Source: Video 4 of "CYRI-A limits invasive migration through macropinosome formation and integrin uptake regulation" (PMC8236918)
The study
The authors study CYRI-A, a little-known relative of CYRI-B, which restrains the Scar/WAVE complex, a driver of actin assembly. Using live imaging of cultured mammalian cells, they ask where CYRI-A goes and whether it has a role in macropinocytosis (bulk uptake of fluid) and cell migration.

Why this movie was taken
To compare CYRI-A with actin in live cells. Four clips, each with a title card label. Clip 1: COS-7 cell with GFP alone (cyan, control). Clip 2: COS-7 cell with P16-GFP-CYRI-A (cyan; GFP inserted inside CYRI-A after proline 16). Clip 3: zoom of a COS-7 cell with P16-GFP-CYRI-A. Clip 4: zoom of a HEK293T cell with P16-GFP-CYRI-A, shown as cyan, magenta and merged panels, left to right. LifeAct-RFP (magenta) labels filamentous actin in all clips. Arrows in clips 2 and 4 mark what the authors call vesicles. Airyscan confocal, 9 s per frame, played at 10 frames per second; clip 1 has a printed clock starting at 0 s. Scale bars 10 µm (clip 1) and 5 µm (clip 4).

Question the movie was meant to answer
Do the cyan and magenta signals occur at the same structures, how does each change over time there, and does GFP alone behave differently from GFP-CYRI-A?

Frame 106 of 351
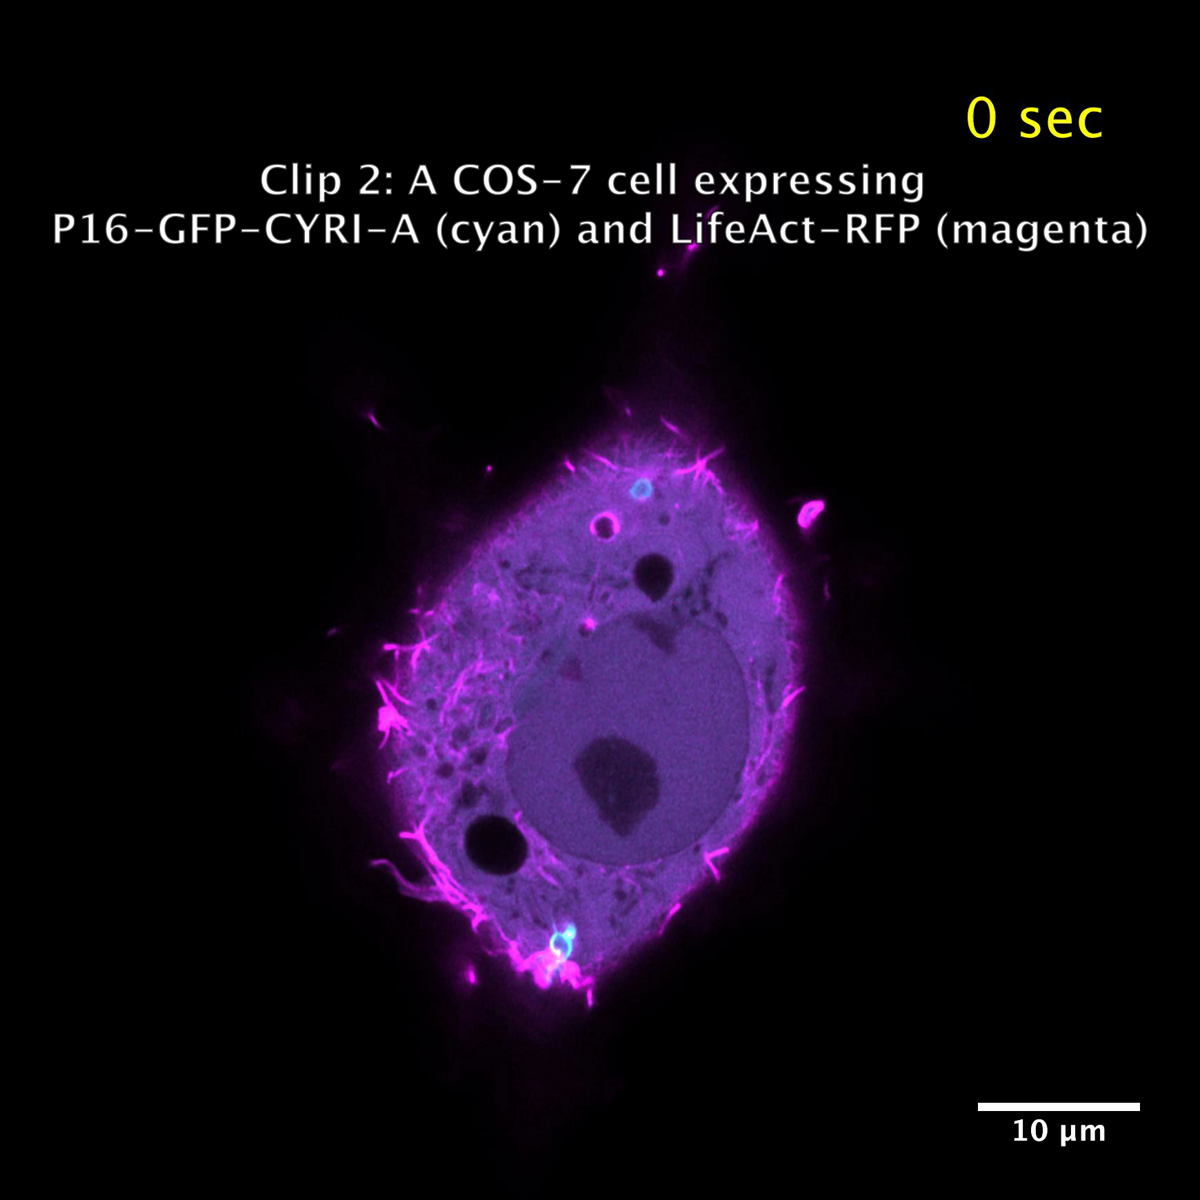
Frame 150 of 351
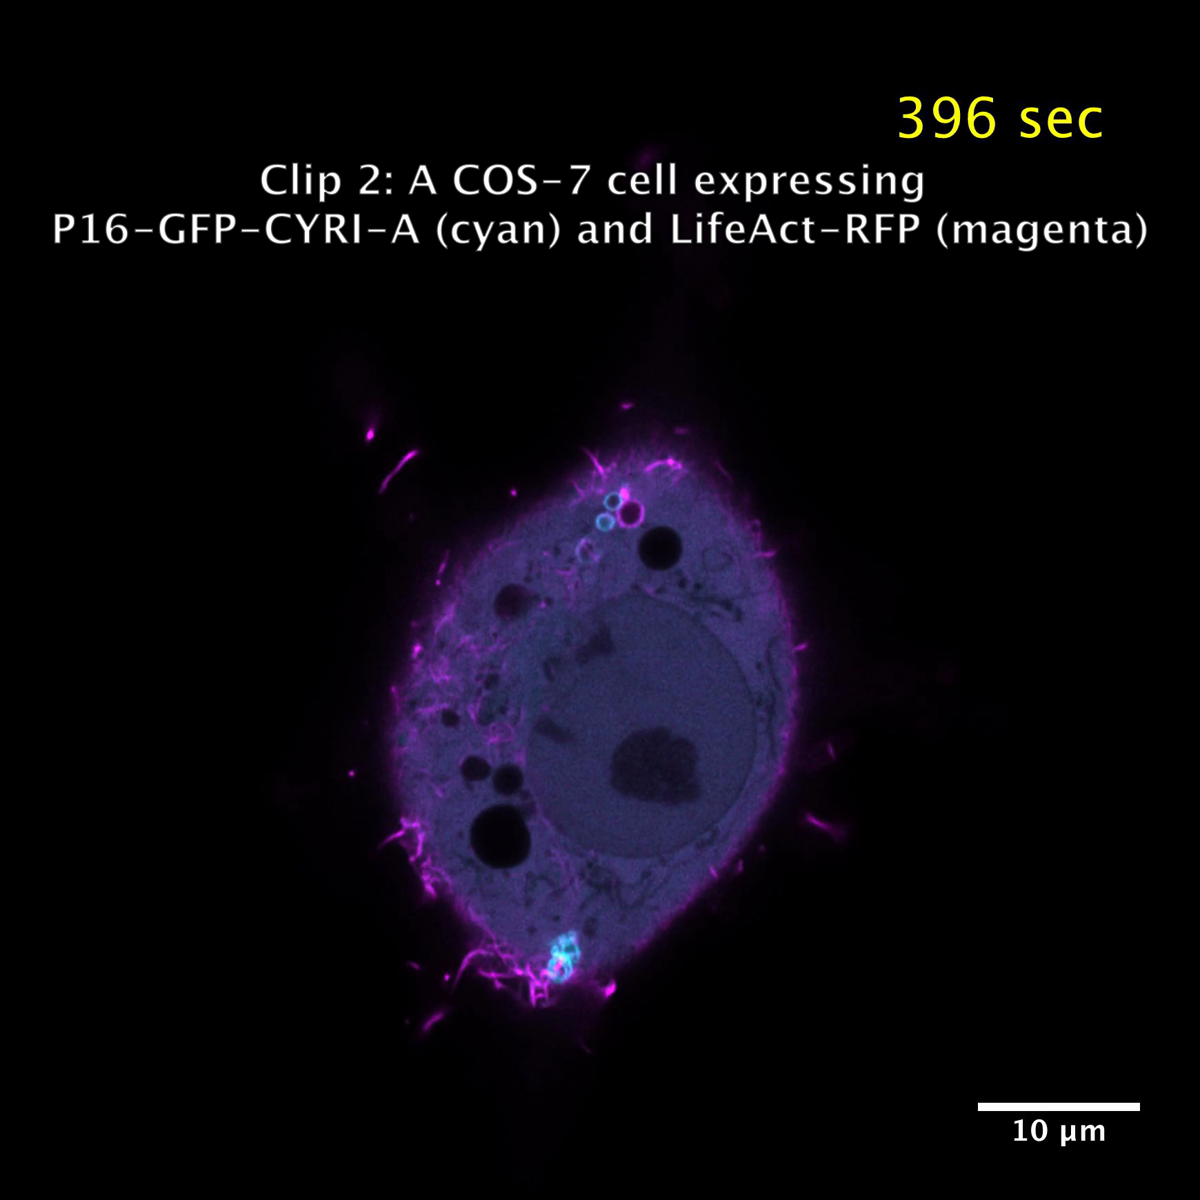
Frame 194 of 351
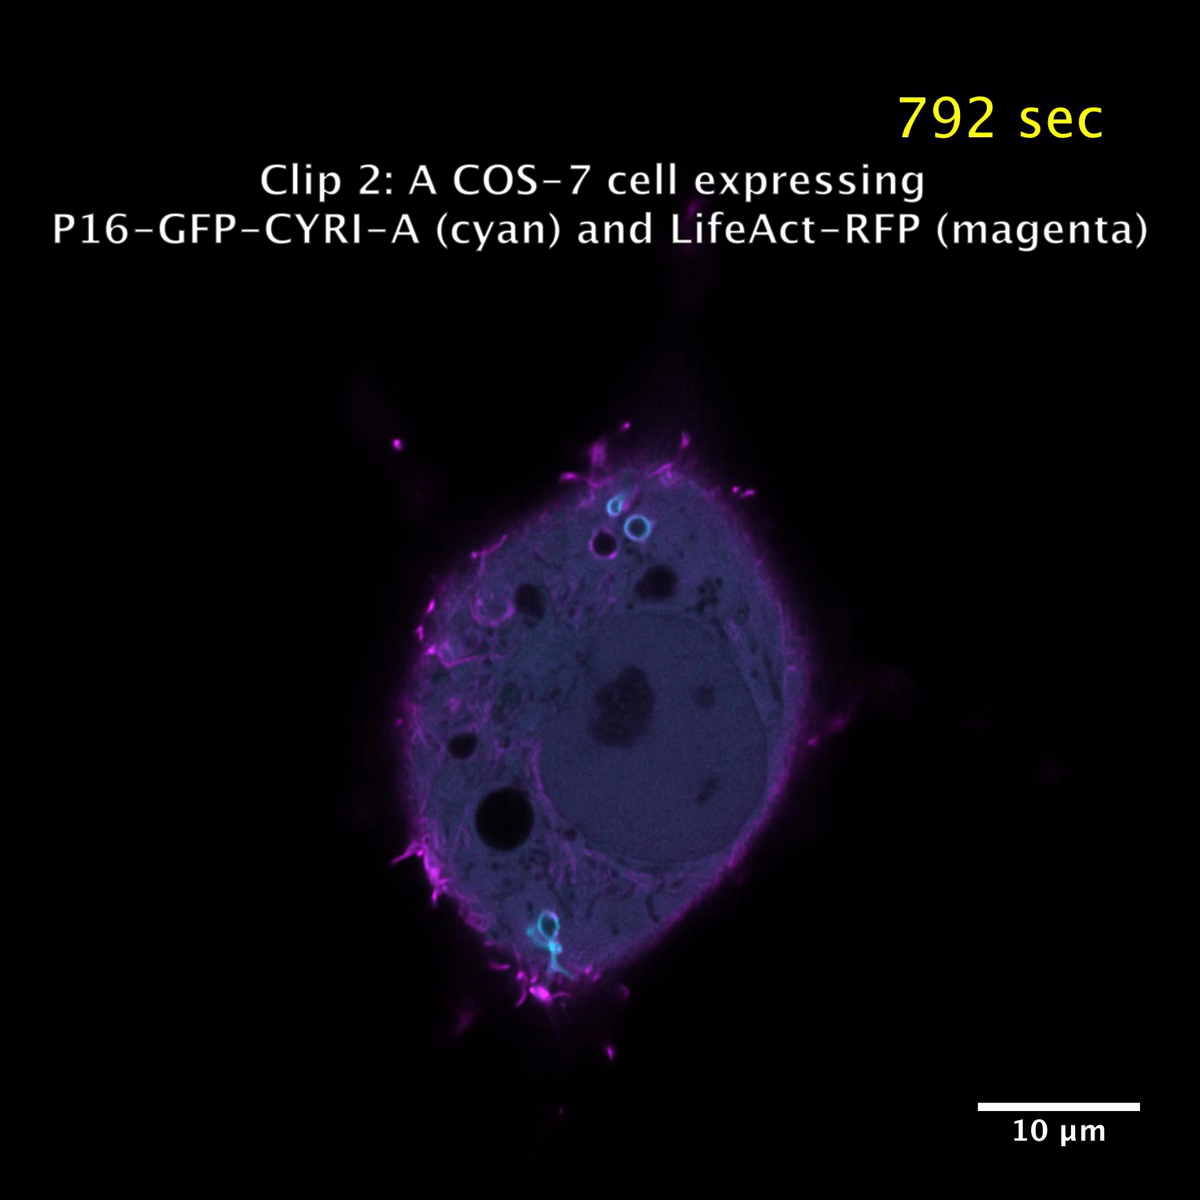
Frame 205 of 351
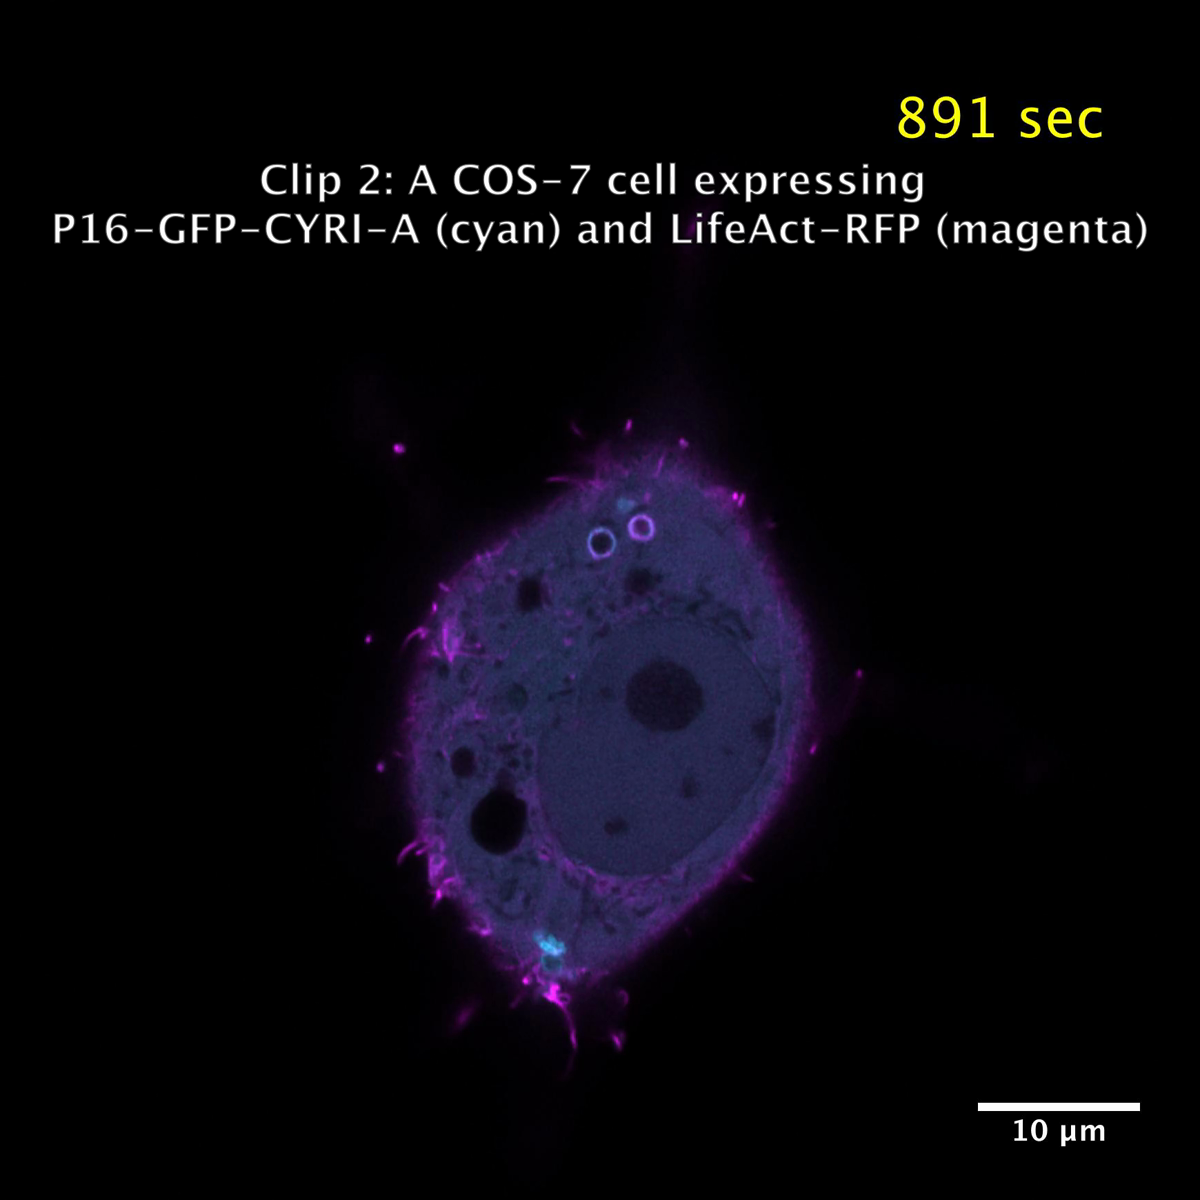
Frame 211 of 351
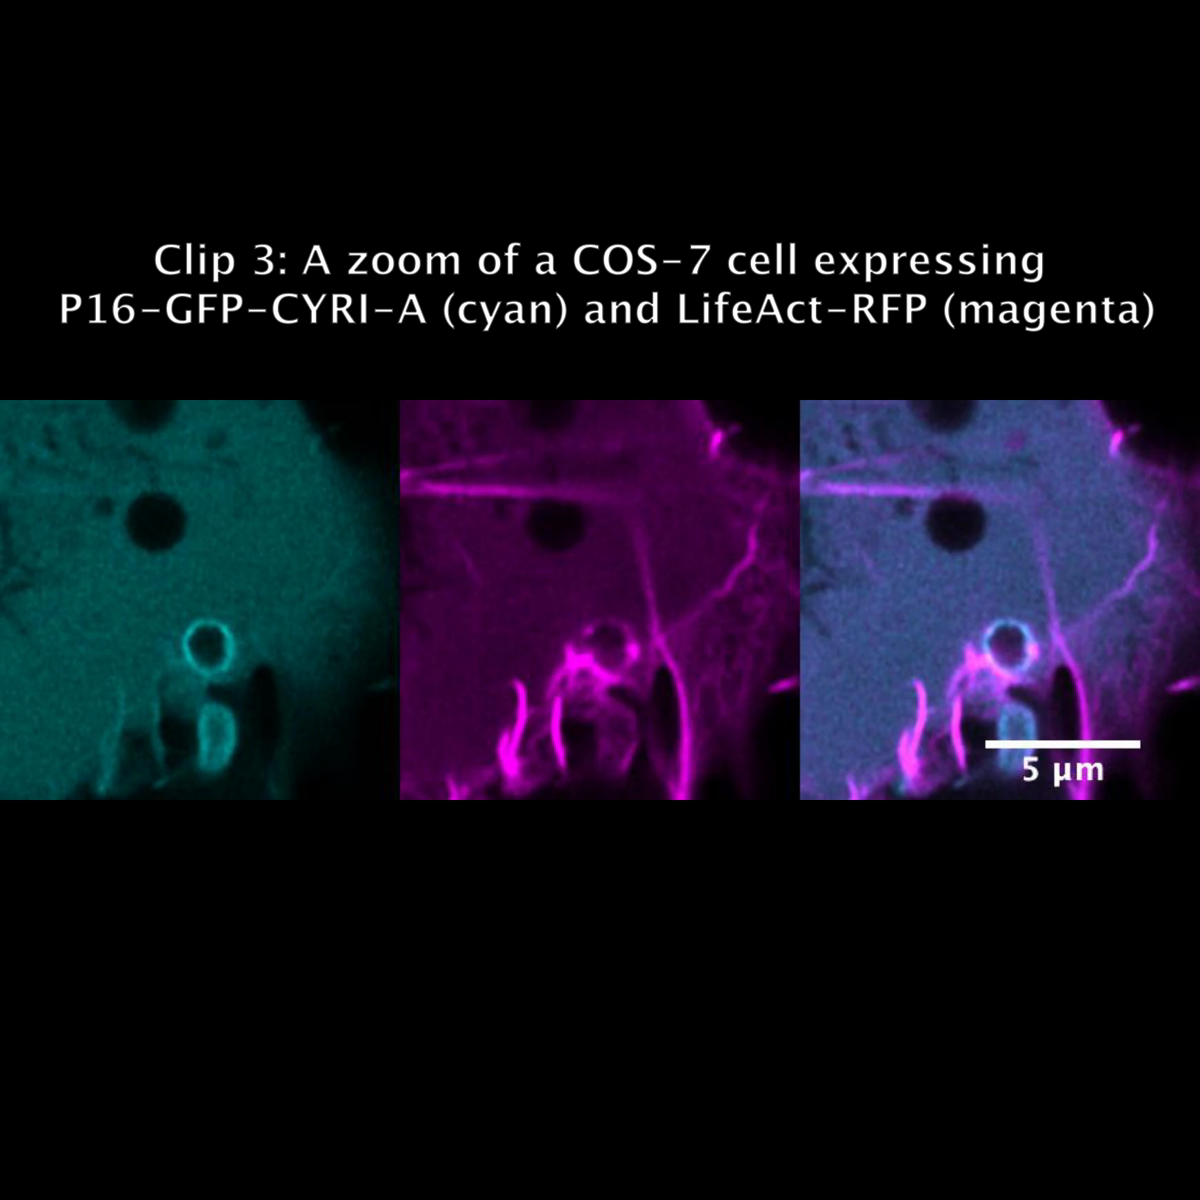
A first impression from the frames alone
One vesicle gains and loses its CYRI-A coat repeatedly instead of once. Seen: CYRI-A on this vesicle peaks near 207, 342, 513, 690 and 837 s, with troughs where only a weak ring or a LifeAct ring remains. An earlier peak near 27 s comes before a tracking gap. Intervals are about 135-180 s. The background suggests recruitment or no recruitment, not a repeating cycle. Inference: Rac1-driven actin assembly followed by delayed CYRI-A inhibition could make the membrane a local oscillator. Cytosolic signal and a second vesicle with different timing argue against bleaching as the cause.

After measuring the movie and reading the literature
One vesicle is re-coated by CYRI-A repeatedly
A single vesicle in one living cell puts on and sheds its CYRI-A coat at least five times in 13 minutes, and two other vesicles and one vesicle cluster also re-coat, although the paper presents this recruitment as one transient event; what drives the repeats is untested.

First, what is not shown: no file lets me test cause. There is no volume imaging, closure marker or RAC1 sensor on the re-coating vesicle, and no CYRI-A mutant in this setting.

CYRI-A is described as visiting a forming macropinosome once, after RAC1 and actin and before RAB5A. The first reader noticed a vesicle that does not follow this. The observation holds.

I tracked the left vesicle of clip 2 and divided ring brightness by nearby cytosol. After 117 s CYRI-A rises five times, to 2.3-3.2 times cytosol, and falls to about 1 between. Re-coating starts at 159, 323, 480, 649 and 801 s, more regular than the peaks. An earlier peak at 27 s precedes a gap at 72-108 s and may belong to another vesicle. Tracking is poor at 387-477 s, and part of the fourth coat is off the mid-plane, so the firmest evidence is bare, sharp phases at 612-639 and 774-792 s, each followed by a coat.

Its neighbour in the same cell also re-coats, but out of step and more slowly (500 and 888 s). In clip 3 a third vesicle is bare for about a minute and re-coats; after a later fusion it loses the coat and does not regain it in view. In Video 3 clip 8, in another COS-7 cell with a differently tagged CYRI-A, a vesicle cluster re-coats and its PIP3 signal also returns. At 468 and 594 s it is rich in PIP3 with little CYRI-A; 54 s later the reverse. This alternation is not strict: PIP3 also rises at 180 and 306 s while CYRI-A stays high.

So the count is three vesicles and one cluster, in one of five other movies and in the main one. Regular rhythm appears in one of those four. Against generality, both vesicles I could follow in the RAB5A clip coated once.

I favour repeated firing of the upstream signal on vesicles that linger in an early state. Whether CYRI-A drives the repeats or merely reports them is open; persistent actin on the coated neighbour and weak later actin peaks speak against a simple inhibitor clock. Contact with new vesicles is a serious rival, with candidates at three of five onsets.

The paper's plots cover single events: Fig. 5 B frames 50-66 and Fig. S3 K frames 10-21. Figs 6, 7, S2 and S5 F were not opened. Repeated actin flashes on phagosomes are known (PMC2920849). What remains new is CYRI-A, and once PIP3, returning to the same macropinocytic vesicle.

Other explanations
1. Contact or fusion with new vesicles re-supplies signalling membrane (about 20%). For: small neighbours become CYRI-A-positive beside A at 333-342 s and 657-666 s, and an actin-rich patch meets A at 801 s, so 3 of 5 onsets have a candidate; the clip 3 vesicle abuts a second coated vesicle. Against: no stepwise growth of A (12-13 px at most peaks); the 333 s neighbour stays separate until about 430 s. Not excluded.
2. Different vesicles crossing the plane, or focus drift (about 10%). For: single plane, gap at 72-108 s, poor tracking at 387-477 s, lumen filling at 675-693 s, r = -0.37 with large-vacuole area. Against: bare phases are sharp, A and B are out of step, the ring is present in every frame from 594 to 891 s, and other fields repeat it.
3. An open surface-connected cup re-ruffling (about 9%). For: near the cell edge; no closure marker. Against: round outline, no visible neck in-plane.
4. Bleaching, scaling or splicing (<1%): cannot restore a ring relative to cytosol; clock runs continuously.
5. CYRI-A overexpression creates or exaggerates it: compatible with all, untested.

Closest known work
Nearest opened: PMC2920849, repeated actin flashes on Cryptococcus phagosomes in macrophages. Same: actin assembles repeatedly on one internal vesicle. Different: phagosome, WASP-Arp2/3, median three flashes in 18 h, no CYRI or PIP3. It cites Yam and Theriot 2004 and Liebl and Griffiths 2009 for the same kind of cycle (neither opened). PMC8236918 (source, opened in passages): one PIP3/actin-then-CYRI-A sequence. PMC8590015 (opened in passages): Phafin2 visits a macropinosome in two distinct stages, not cycles. PMC11219039 (opened in passages): CYRI-B on macropinosomes about 40 s, no recurrence in the passages. PMC3260314 (abstract only): two waves of phagosomal PtdIns(3)P. PMC10212538 (CYRI review, not opened). Left as new: repeated return of CYRI-A, and of PIP3 in one cluster, to the same macropinocytic vesicles.

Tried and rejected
One universal period: rejected (A about 160 s; B onsets 500 and 888 s; Video 3 clip 8 irregular). Shared frame-wide cause: A-B correlations -0.03 slow and -0.06 fast. Stepwise growth by fusion: not seen. The 0.93 autocorrelation at 324 s is not used (short-overlap inflation). Video 3 clip 8 tracking misses frames 577, 579, 597 and leaks into cytosol in several frames (areas over 3,000 px); no chance level was computed for r = 0.48. The clip 3 vesicle, after fusing with its partner and losing its coat at frame 255-256, was not seen to re-coat, so cycling ends. Two-stage maturation as for Phafin2 does not predict five coatings.

